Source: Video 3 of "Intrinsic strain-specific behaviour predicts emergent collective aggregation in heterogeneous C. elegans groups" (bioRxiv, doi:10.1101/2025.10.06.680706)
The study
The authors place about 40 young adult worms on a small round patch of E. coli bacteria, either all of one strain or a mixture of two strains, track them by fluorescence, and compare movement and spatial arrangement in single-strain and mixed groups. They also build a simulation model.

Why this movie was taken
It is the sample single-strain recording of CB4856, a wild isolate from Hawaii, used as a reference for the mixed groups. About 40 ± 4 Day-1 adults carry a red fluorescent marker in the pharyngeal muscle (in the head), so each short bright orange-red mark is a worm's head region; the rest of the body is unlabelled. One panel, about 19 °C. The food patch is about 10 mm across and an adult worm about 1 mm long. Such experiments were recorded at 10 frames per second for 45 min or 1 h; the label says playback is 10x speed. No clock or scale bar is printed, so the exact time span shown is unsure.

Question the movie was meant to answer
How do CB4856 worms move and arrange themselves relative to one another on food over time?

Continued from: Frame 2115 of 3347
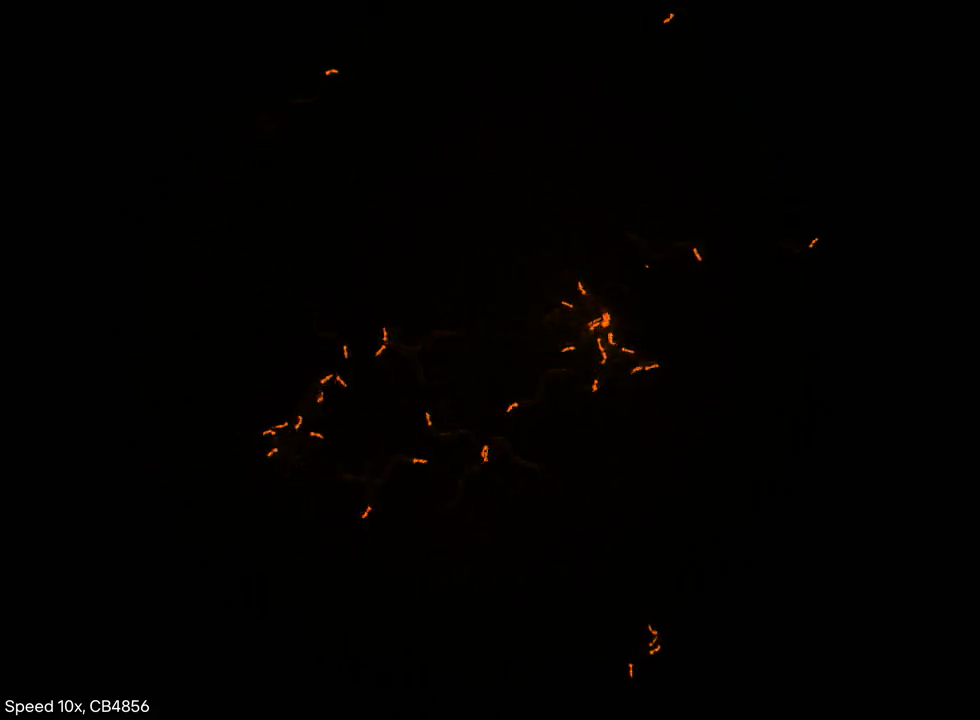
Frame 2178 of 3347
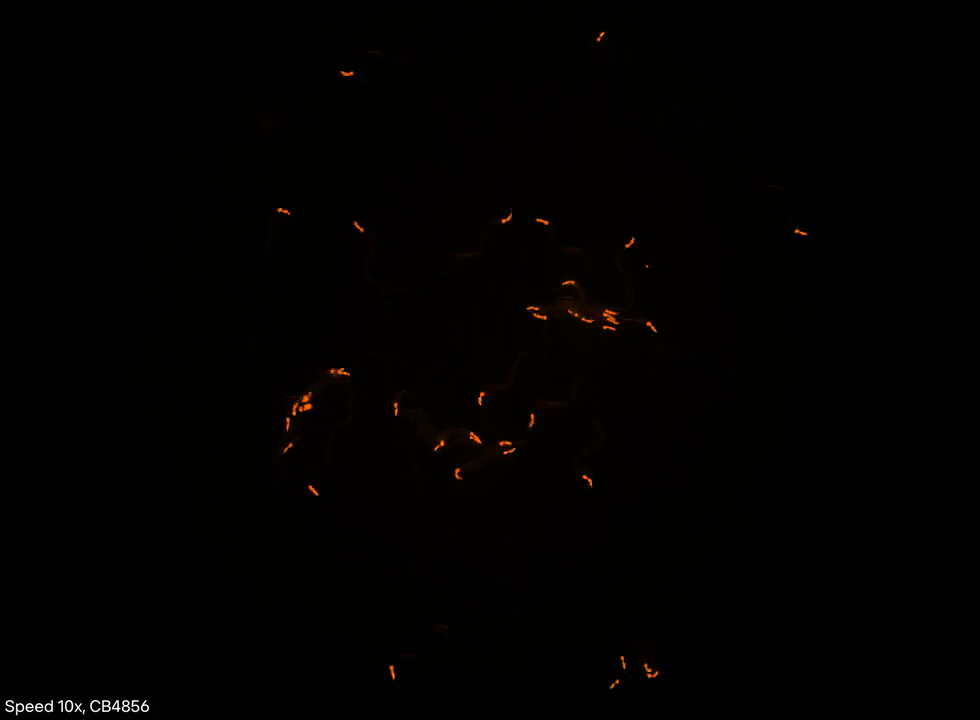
The CB4856 worms shift from one dominant clump toward three groups, as the upper clump thins and the left and middle groups gather. The upper clump first re-packs its heads, so its earlier loosening was not yet dispersal. It then fans out and ends as a thin file around one curled worm. Several heads now lie between it and the middle group with bodies trailing back toward it, probably departing worms.

The left worms reverse their scattering, closing into a clump along a faint mass of bodies. The middle worms draw into a tight cluster of about six, then loosen slightly, strengthening the possibility of a new group. Roaming worms probably seed or rebuild groups where they meet, as touch and shared oxygen consumption favour turning back. Food depleted beneath the old clump could also drive the shift.

One worm probably travels from the middle toward the lower-right group, then turns away leftward without joining. That group stays at its site while reshuffling, so proximity alone does not ensure capture.

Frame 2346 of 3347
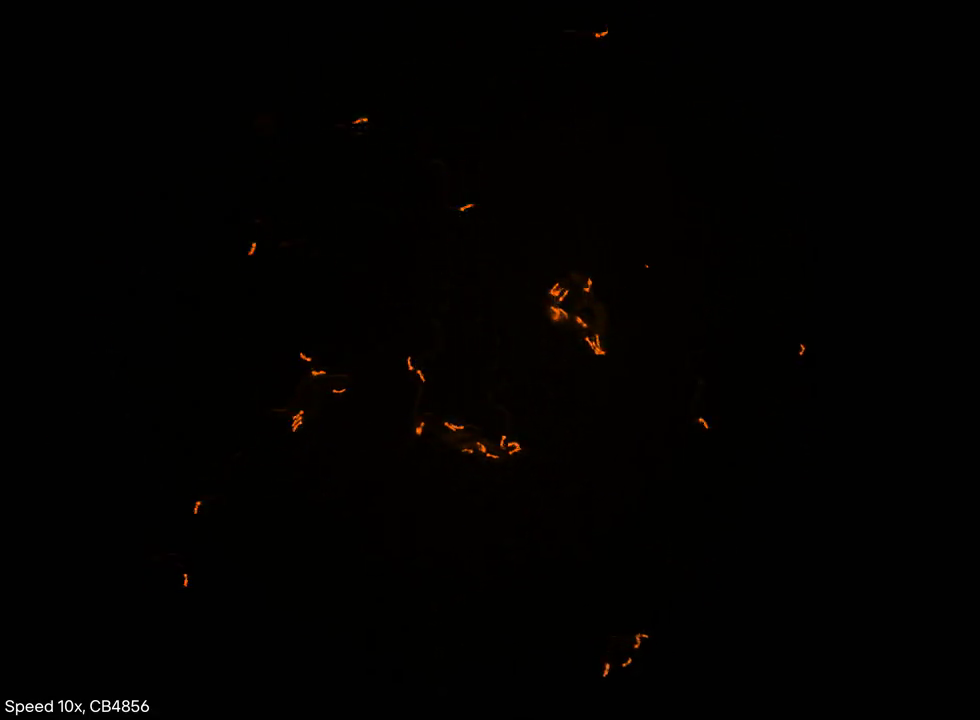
The CB4856 worms partly rebuild the upper clump while the middle group consolidates, so the upper clump's thinning was not a one-way decline. Its stretched file of heads draws together into a compact, roughly round clump of about 13 or 14 heads, well short of the 20 or more it held at its largest. Two neighbouring heads just below it are probably absorbed on the way. The pharynges then open into a ring before lengthening again along curved, faint bodies, so the worms keep circulating or turning inside the regathered group. Its return to the same site argues against food there being wholly spent and fits recapture by neighbours; the incomplete recovery still leaves room for partial depletion.

The middle group first holds heads at both ends of a faint body bundle, then gains heads along its length, now looking like an established clump of about ten. The left group instead strings out, ending with three aligned heads apart from several others.

High on the patch, about four roamers converge briefly and separate without clumping, again suggesting that a chance meeting is often too weak a cue. The lower-right worms stay but spread slightly.

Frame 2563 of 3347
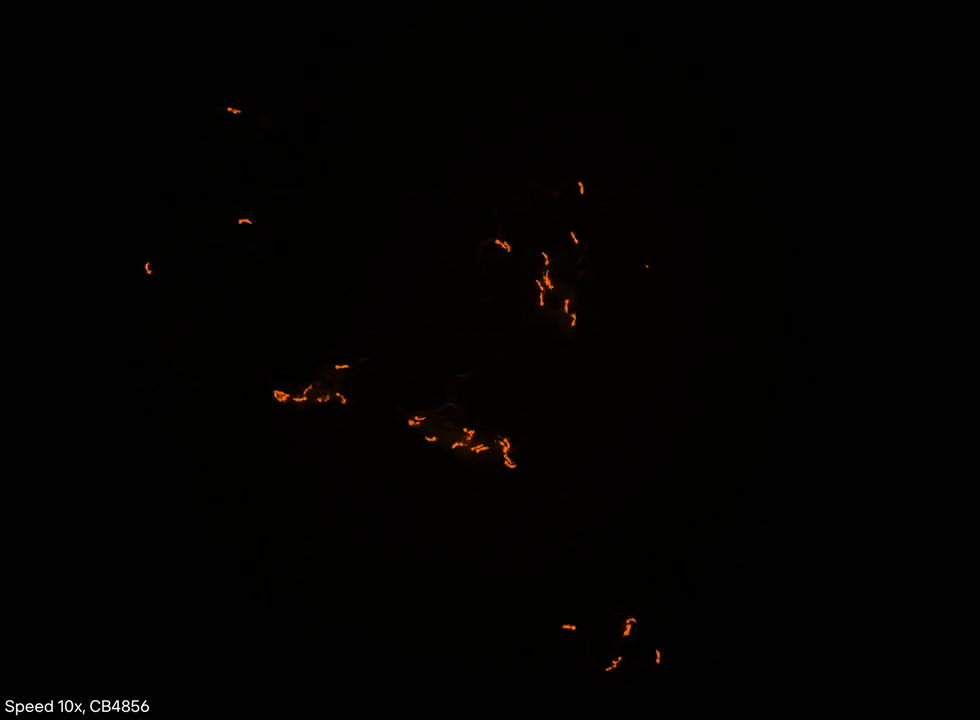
The CB4856 worms shift their tightest aggregation from the upper clump to the middle one. In the upper group, pharynges first line the rim of a faint loop of bodies, then separate into a loose column with a few heads spaced above it, so the rebuilding I described was short-lived. Probably the heads probe oxygen-richer surroundings at the rim, and the local oxygen depletion that favours turning back weakens as worms spread apart; exhausted food could add to this.

The middle worms stay together throughout. Many pharynges gather at the lower-right end with a few at the opposite end, then spread along the bundle, suggesting that worms slide or turn without breaking contact. The left worms, first in an arc with heads at both ends of faint bodies, draw into a compact row.

Lone worms on the far right and lower left are no longer seen there late on, probably having joined groups or moved elsewhere. The lower-right worms briefly pair, file and spread, but keep their site.

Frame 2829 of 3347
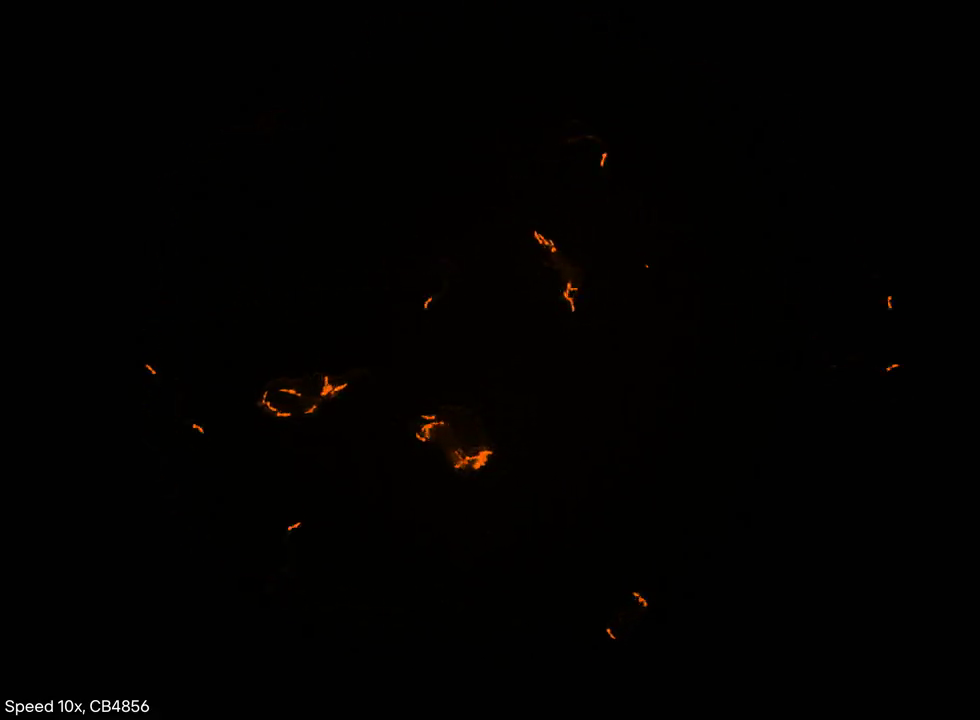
The CB4856 worms concentrate into the middle and left clumps while the upper group shrinks to a small remnant. In the middle, pharynges first spread across the clump, then pack at its lower-right end, with a smaller set opposite and a faint mass of bodies between. Worms probably lie side by side facing both ways, sharing touch and oxygen depletion.

The left worms stretch into a file, then close into a ring. Many pharynges lie along its rim, not pointing outward, so these worms probably follow the edge and turn back inward rather than leave.

The upper worms scatter, then regain a curved bundle with about six heads split between its ends. Recapture thus still works there, but with fewer worms; local food depletion could contribute. The lower-right group thins to about three heads, weakening my view of it as a settled dwelling site.

Lone worms reappear on the far right and lower left. Many roamers keep to the periphery, again compatible with lawn-border following.

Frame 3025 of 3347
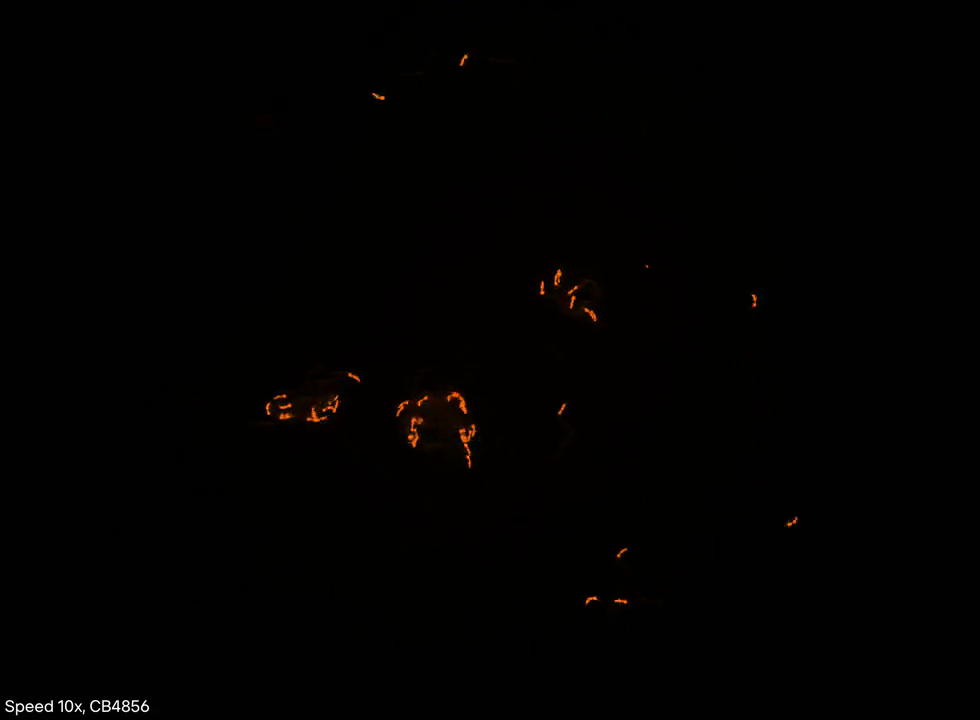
The CB4856 worms keep three clumps of unequal size at their sites, so the upper remnant is no longer shrinking and a small group can last. About six pharynges there sit mostly at opposite ends of a faint body bundle, then open into a loose fan.

The middle clump stays largest, with about 16 heads, while changing shape repeatedly. Its heads spread from a packed lower end into a diagonal string, re-form a ring, line one flank, and finally arch around the faint bodies. The left clump's ring likewise stretches into a file, then gathers into two curved sets of heads. Worms probably circulate along neighbours and turn back at the rim; fresher bacteria there could also attract feeding heads.

Not every worm stays on the food. Two on the far right travel out together well past the limit that roamers usually keep, probably onto bare agar, then come back one after the other and probably become the visitors to the lower-right group. Contact and food both fail to hold them there: the lower-right worms form a brief file, take in the visitors, then scatter, weakening my dwelling interpretation further. Two worms high on the patch also come close without clumping. Travel, including short trips off the lawn, thus continues alongside clumping.

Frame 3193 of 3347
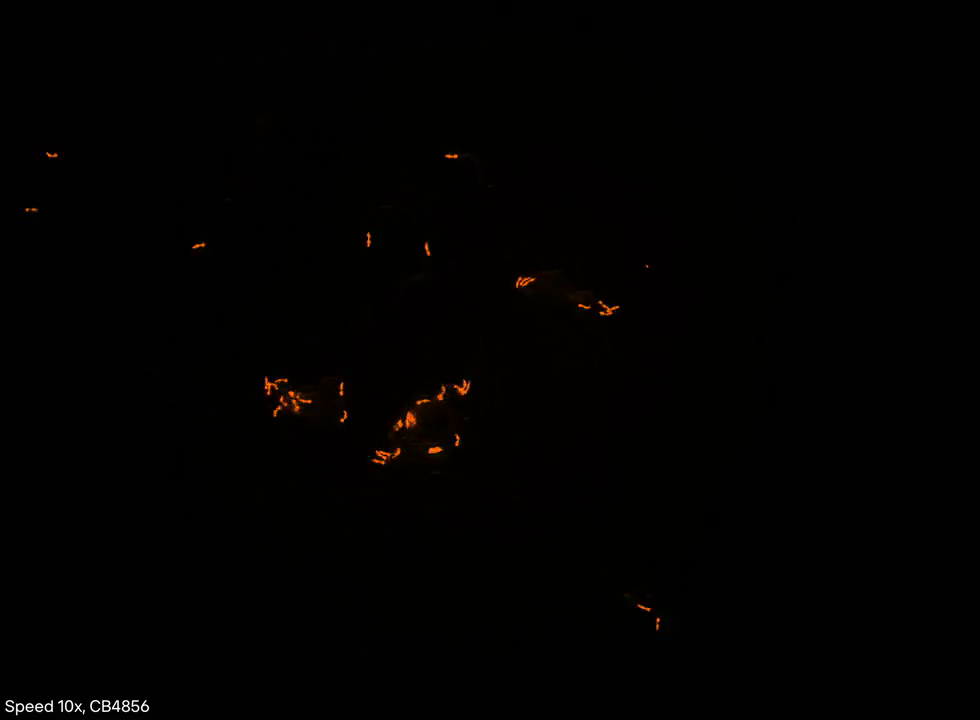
The CB4856 worms keep three clumps at their sites while the travellers outside redistribute, so clump shape changes much faster than clump position. In the middle clump, arched pharynges pack densely on the right side, then draw out diagonally and line both flanks of the faint bodies. The left worms regroup between the two ends, finishing mostly at the far left. The upper group persists, closing into a bundle with about three parallel heads at one end and four at the other. Such side-by-side contact probably sustains touch and perhaps a shared fall in oxygen.

High on the patch, probably two roamers follow the same broad arc leftward, one well behind the other. An oxygen-poor lawn border could guide them, or the second could follow the first one's track. The leader, however, runs on past the limit that roamers usually keep and lingers far out on the left, probably off the food, so the border does not always turn a worm back.

Roamers below the clumps vanish, some probably joining, while about six heads end up above and left. The lower-right visitors also leave, yet two worms stay closely paired, so "scatter" overstated that breakup.

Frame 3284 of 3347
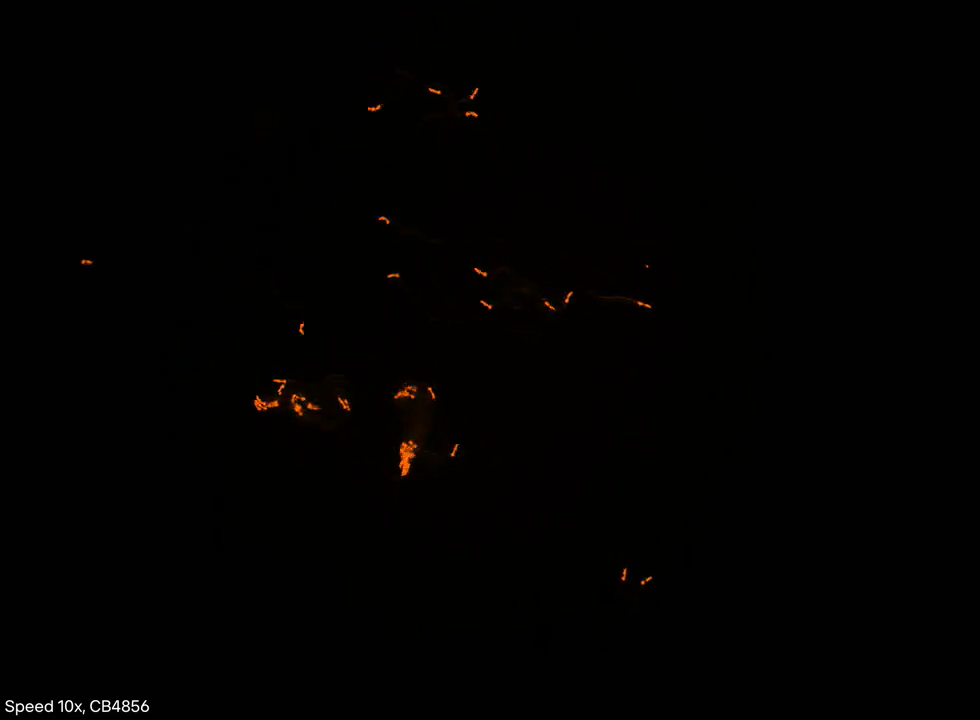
The CB4856 worms break up the small upper group while the two larger clumps hold, so my recent suggestion that a small group there can last needs correcting. Its pharynges first close into a tight file, then spread over several body lengths. Two worms are probably leaving in opposite directions, their bodies trailing back toward the old site. With few neighbours, leavers probably are no longer slowed or turned back, though spent food could also contribute.

The middle clump stretches, then packs most of its pharynges at the lower end beneath a faint mass of bodies, so most of its worms now probably face the same way. The left clump's heads curl into a ring and regroup, and it probably captures a roamer that comes in from the far left; a second ends just above it.

High on the patch, three or four roamers keep meeting without knotting. Another worm crosses the far lower-right corner, well outside the usual range, and leaves view, so some worms are still straying off the food. The lower-right pair stays loosely together while drifting, which suits mutual contact or local foraging better than a fixed dwelling spot.

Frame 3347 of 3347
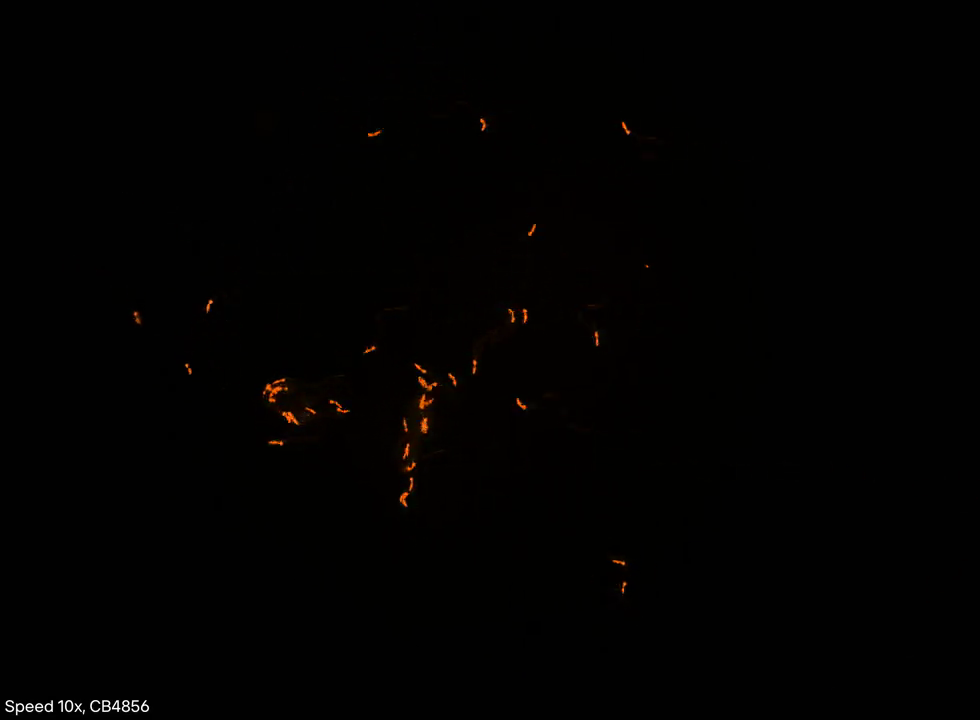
The CB4856 worms end with two groups still held together, of roughly 17 and 12 heads, but neither rigid nor closed. The middle clump's packed pharynges spread along both flanks and stretch into a long file, so the shared facing direction I inferred was brief. This file probably forms as worms slide along neighbours; loosening from spent food is also possible.

The upper remnant briefly draws three or four heads together, then strings out toward the middle clump. One worm probably reaches it, and another head lies partway with its body trailing back, so this breakup partly feeds another group. A lone worm comes in from the far right, well beyond the usual range of the roamers, and crosses several body lengths back toward the same clump without yet joining. This fits a worm that strayed off the food returning fast to it, though a chance path could look alike.

The left clump opens into a ring, then gathers at its outer end, with one head just outside. The lower-right pair stays together. Over the recording, CB4856 aggregation is thus partial and dynamic. Large clumps exchange worms and outlast several small groups, but size alone does not decide survival: a few worms kept together at the lower right almost throughout. Oxygen, touch and food remain probable, untested drivers.

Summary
CB4856 worms crawl and feed on a shared lawn; the pharyngeal marker shows where their heads are. From other work, their low-activity NPR-1 leaves RMG output less inhibited, so ambient oxygen sensed by URX keeps them moving, and they tend to clump.

At frame 1 the worms are dispersed, close to an even scatter. Small side-by-side bundles settle right of centre and at the lower left before frame 300, and the upper interior knot packs only by frame 393. The upper clump then grows from about 6 heads to about 12 (frame 981), 17 (frame 1366) and 22 (frames 1842 to 1940), while the lower-left group dissolves around frame 1583. From frames 2115 to 2178 worms leave the upper clump and gather at left and middle sites. It partly rebuilds to about 14 heads by frame 2346, shrinks by frame 2829 and breaks up after frame 3193. The middle and left groups remain at frame 3347 with about 17 and 12 heads. Probably worms slow among neighbours and turn back at a clump's rim, as npr-1 mutants do (PMC6522220). Real elapsed time is unknown.

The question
The movie answers this largely for one group. CB4856 worms start scattered (frame 1), then gather until roughly 60 to 75% of heads lie in groups of four or more (from frame 981 on), while others roam alone. In the study's companion recordings, counted the same way, N2 stays almost ungrouped (2 to 7%) and npr-1 worms group to a similar extent as CB4856. Lone CB4856 worms also move roughly two to five times as far per frame as lone N2 worms, and farther in the second half than the first. Clumps change shape constantly, from bundle to ring to file, but shift little, at most about a body length over long stretches. Worms join (frames 1842, 1940) and leave (frame 2115), and dominance passes from the upper to the middle clump (frames 2178 to 2829). Large clumps outlast several small ones, but a few lower-right worms stay together almost throughout.

Identities inside clumps cannot be read, and the lawn edge shows only indirectly, as a limit that roamers rarely cross. One recording per strain gives no variation between groups and no test of oxygen, touch or food.

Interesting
First, the main clumps form in the interior, although low-NPR-1 worms often gather at the lawn border. Contact between worms may outweigh the border, or the lawn may be thin and even, as in similar experiments (PMC6522220), leaving no thick, oxygen-poor rim. I am fairly sure of the pattern, unsure of the cause. Imaging GFP-labelled bacteria and varying ambient oxygen would separate these.

Second, the dominant clump changes site by worms moving between groups, not by the clump travelling as a body, unlike the travelling clusters of npr-1 swarming (PMC6522220). Worms may exhaust bacteria locally and move on, or group sizes may fluctuate by chance. The upper clump's partial rebuilding at frame 2346 argues against fully spent food; the faster lone worms and the trips off the patch late on (frames 3025 to 3347) would fit growing depletion. Confidence is moderate. Repeating with non-growing or replenished food, while mapping lawn density, would test it.

Third, pharynges often sit at clump ends or line the rim (frame 2829), with bodies inside. Heads may seek fresh bacteria or sample a slight oxygen gradient, since calculations suggest that clumps do not lower oxygen steeply (PMC6522220), or side-by-side packing alone may produce this. Confidence is moderate for the arrangement, low for its function. Whole-body labelling, oxygen microsensors and *gcy-35* mutants would help.

